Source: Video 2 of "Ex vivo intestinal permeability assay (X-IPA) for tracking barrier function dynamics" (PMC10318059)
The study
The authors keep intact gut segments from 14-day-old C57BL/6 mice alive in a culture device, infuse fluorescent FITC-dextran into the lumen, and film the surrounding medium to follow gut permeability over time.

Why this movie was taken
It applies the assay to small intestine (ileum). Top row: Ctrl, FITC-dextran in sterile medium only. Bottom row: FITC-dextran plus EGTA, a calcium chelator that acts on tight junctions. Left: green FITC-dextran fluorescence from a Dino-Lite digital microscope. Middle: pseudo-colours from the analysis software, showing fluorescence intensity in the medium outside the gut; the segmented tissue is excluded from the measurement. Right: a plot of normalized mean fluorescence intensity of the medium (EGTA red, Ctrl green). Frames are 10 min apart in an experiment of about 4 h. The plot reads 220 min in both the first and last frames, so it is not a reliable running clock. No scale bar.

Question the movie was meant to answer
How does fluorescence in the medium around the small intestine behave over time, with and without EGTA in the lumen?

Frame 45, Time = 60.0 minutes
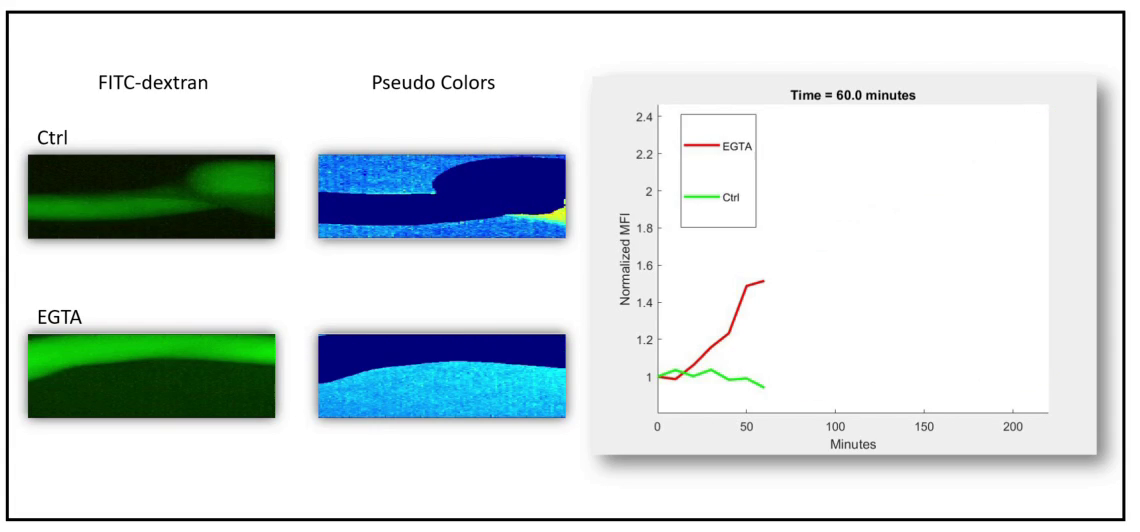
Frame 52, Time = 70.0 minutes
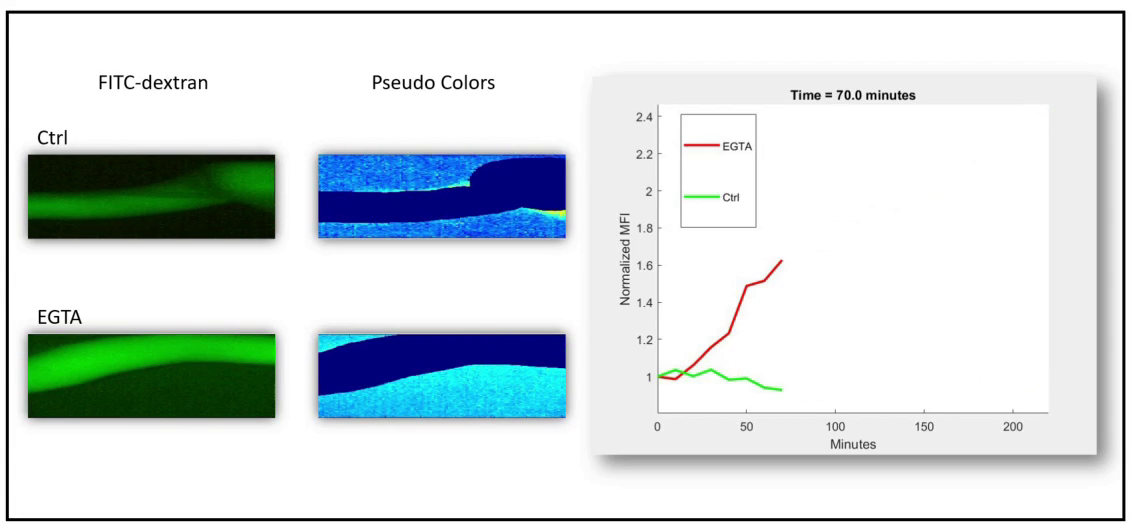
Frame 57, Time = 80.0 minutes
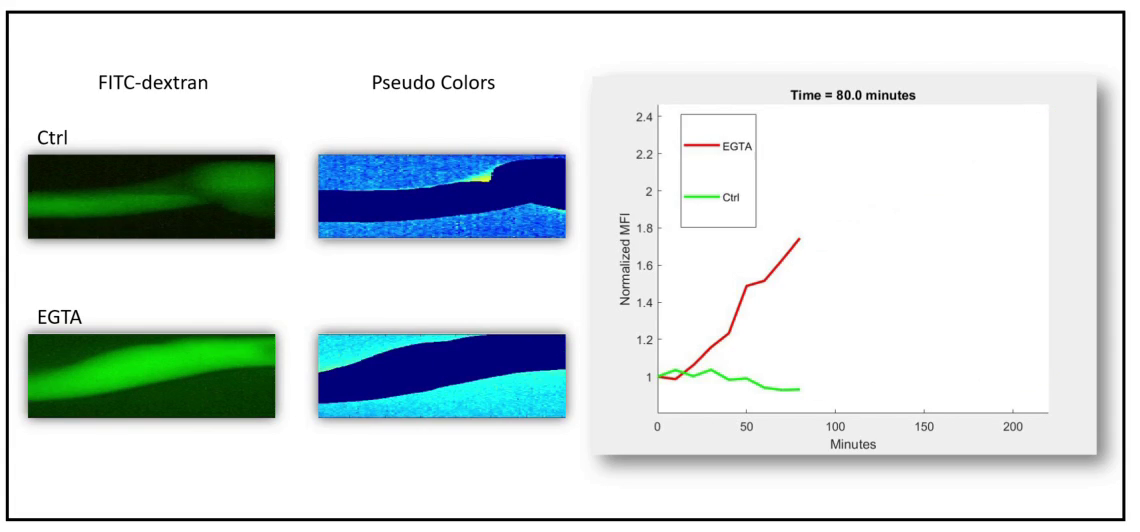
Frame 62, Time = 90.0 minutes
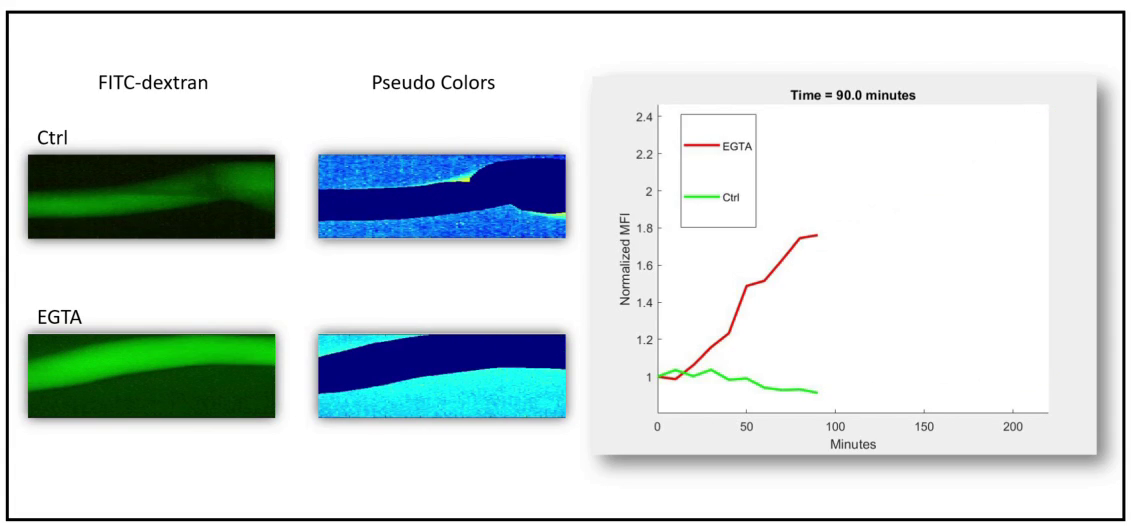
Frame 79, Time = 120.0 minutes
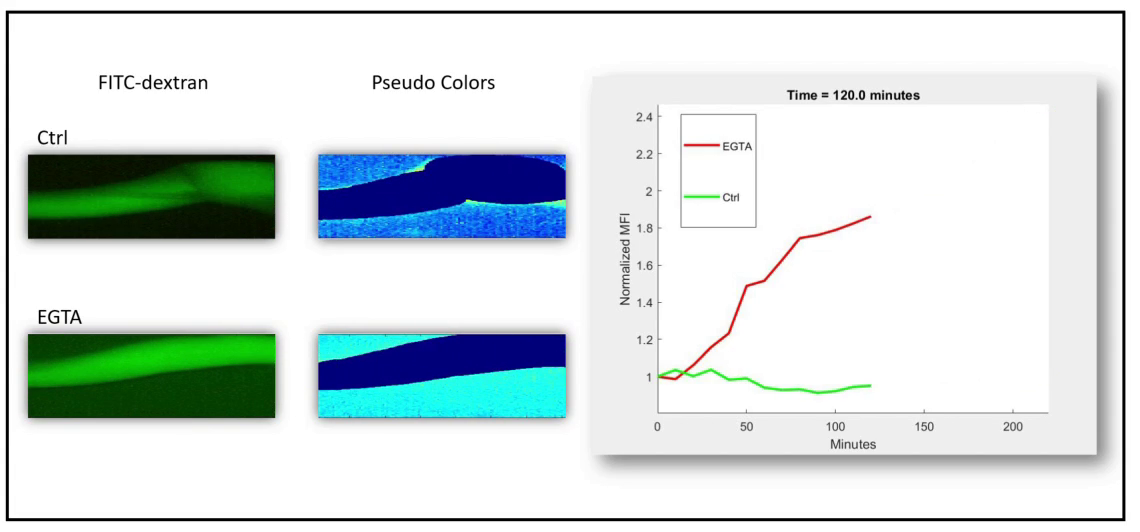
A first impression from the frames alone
The two guts may share a slow intensity drift, and correcting for it removes the 60 min pause in the EGTA leak. Seen: between 50 and 60 min the control medium drops from about 0.99 to 0.94 just as the EGTA rise almost stops. Both lumens are dimmer in the middle of the film than late on, and the control medium sags to about 0.92 and then returns to about 1.0. Dividing the plotted EGTA values by the control values gives about 1.25, 1.50, 1.62, 1.74 and 1.87 at 40 to 80 min. The jump at 50 min remains, but the pause becomes a steady rise. The slowdown from 90 to 120 min also survives. Inference: a common factor such as illumination, temperature, medium pH acting on FITC, or a shared infusion line may affect both records. This weakens the earlier idea that flux fell at 60 min as pressure relaxed. The ratio is only a rough correction because the camera offset and lumen glow are additive.

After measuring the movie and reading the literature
No shared 60-minute dip found in two guts
Dividing a leaky gut's signal by a control gut's signal does erase a brief pause at 60 minutes, but the two recordings show no dependable shared dip, so the division is not a valid correction and the cause of the pause remains undetermined.

The decisive test, a sealed fluorescent reference filmed beside both guts, cannot be run on this movie. What follows concerns one EGTA gut, one control gut and one ten-minute step.

A gut leaking dye brightens the fluid around it. Here the EGTA-treated ileum's fluid jumps at 50 min, hardly rises at 60 min, then climbs again. The first reader saw the control's fluid dip at the same moment and proposed a common drift.

The numbers are right: ratios match to about 0.01, and the control sag is present in pixels far from the gut, though it is only one or two grey levels in about nineteen.

The explanation is not supported. A 5% shared loss should dim the gut contents too; 0 of 2 dim at 60 min. Plotted frame-to-frame changes are uncorrelated over 22 steps (r=-0.06), while an injected shared gain of 2% was detected in 89% of trials. Some evidence points the other way: far-pixel changes correlate (r=0.53, p=0.013, n=21), as do halo-subtracted ones (r=0.46). The far-pixel correlation depends on the 40-60 min steps and falls to 0.08 without them; glow from the control's loop contaminates its far pixels at 50 min, and fixed patches show no positive correlation over all steps. A drift of 1% per frame or less cannot be excluded.

Division is also the wrong operation. Control fluid sits near the camera's no-dye floor (same settings assumed). Subtracting its change in counts leaves a clear pause, and division roughens the later trace.

What, then, causes the pause? I first favoured glow beside the gut leaving the measured area, because near-gut fluid dimmed at 60 min. Further tests went against that as the main cause: fluid at least 15 pixels away pauses as much as the plot does, and over the whole film gut displacement does not predict the near-gut part. The pause is better described as the second half of a jump-and-pause in the EGTA chamber. It coincides with the gut kinking and moving; stirring, scatter, a burst of dye or a brief true fall in leak all remain possible and untested.

Three of four other films show similar early sags in low-leak traces; step coupling was tested in one and was absent, though slow levels correlated.

The paper gives ileum results as endpoints, plots the curves only in this video, describes no reference dye and already divides by control at the endpoint. Searches found nothing closer. The proposed correction should not be used, and the pause should not yet be read as biology.

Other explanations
(a) Shared multiplicative gain step of about 5% at 60 min. For: the plotted coincidence; one device, two chambers per camera (whether these two shared one is not stated); both lumens brighten late; far-pixel r=0.53. Against: 0 of 2 lumens dim, plotted r=-0.06, the far-pixel correlation vanishes without 40-60 min. About 7%.

(b) Small shared additive or slow drift (1% per frame or less). Cannot be excluded by these tests; explains at most part of the pause, because additive subtraction leaves it. About 20% as a contributor. Cubic-detrended levels do not support it (r=-0.36, p=0.10).

(c) Control sag from its own changing loop glow. For: control near-gut part tracks gut area (r=0.74, p<0.001, n=21); a 140 min bump comes with a wedge under the loop. Against: the sag is also in far patches.

(d) True brief fall in EGTA flux at 60 min. Not excluded: the far and fixed-patch pause supports it. Against: a single sample right after an anomalous jump and movement. About 15%.

(e) Auto-exposure. Fits the early control fall, not its later recovery while EGTA kept brightening. About 5%. Not testable without camera settings.

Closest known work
PMC10318059 (opened; the source and the nearest paper): same data, same control-division convention at the endpoint. What is left as new is only a caution that frame-by-frame division by a near-floor control is not a valid drift correction.
PMC10383544 (opened at passages): temperature alters fluorescein absorption and acid-base balance at pH 6.5. Same: a known route to dye-signal drift. Differs: cuvette chemistry, no gut.
PMC8469510, PMC10934543 (search summaries only): fluorescein temperature and pH dependence.
PMC11222984, PMC6027670 (search summaries only): gut-sac permeability assays.
Six searches gave nothing closer.

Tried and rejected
- Shared gain, by plotted increments, far pixels, fixed patches, lumens and detrended levels, with injected shared gain as positive control. Mixed: two of the measures gave positive correlations; the far-pixel one is driven by 40-60 min.
- Near-gut glow as the main cause of the pause (my first explanation): distance bins, halo fits and margins favoured it (18, 25, 31); the whole-movie test and fixed patches went against it (36, 39). Demoted.
- Ratio versus additive versus offset correction: only the ratio removes the pause (22, 39).
- Raw medium values in the other movies not used for correlation because cross-fades left extra or missing states (25).
- A sealed dye reference, lamp, pH, exposure and pump logs, which the claim needs, are not available.
- A check failed on an indexing error; redone in 18.

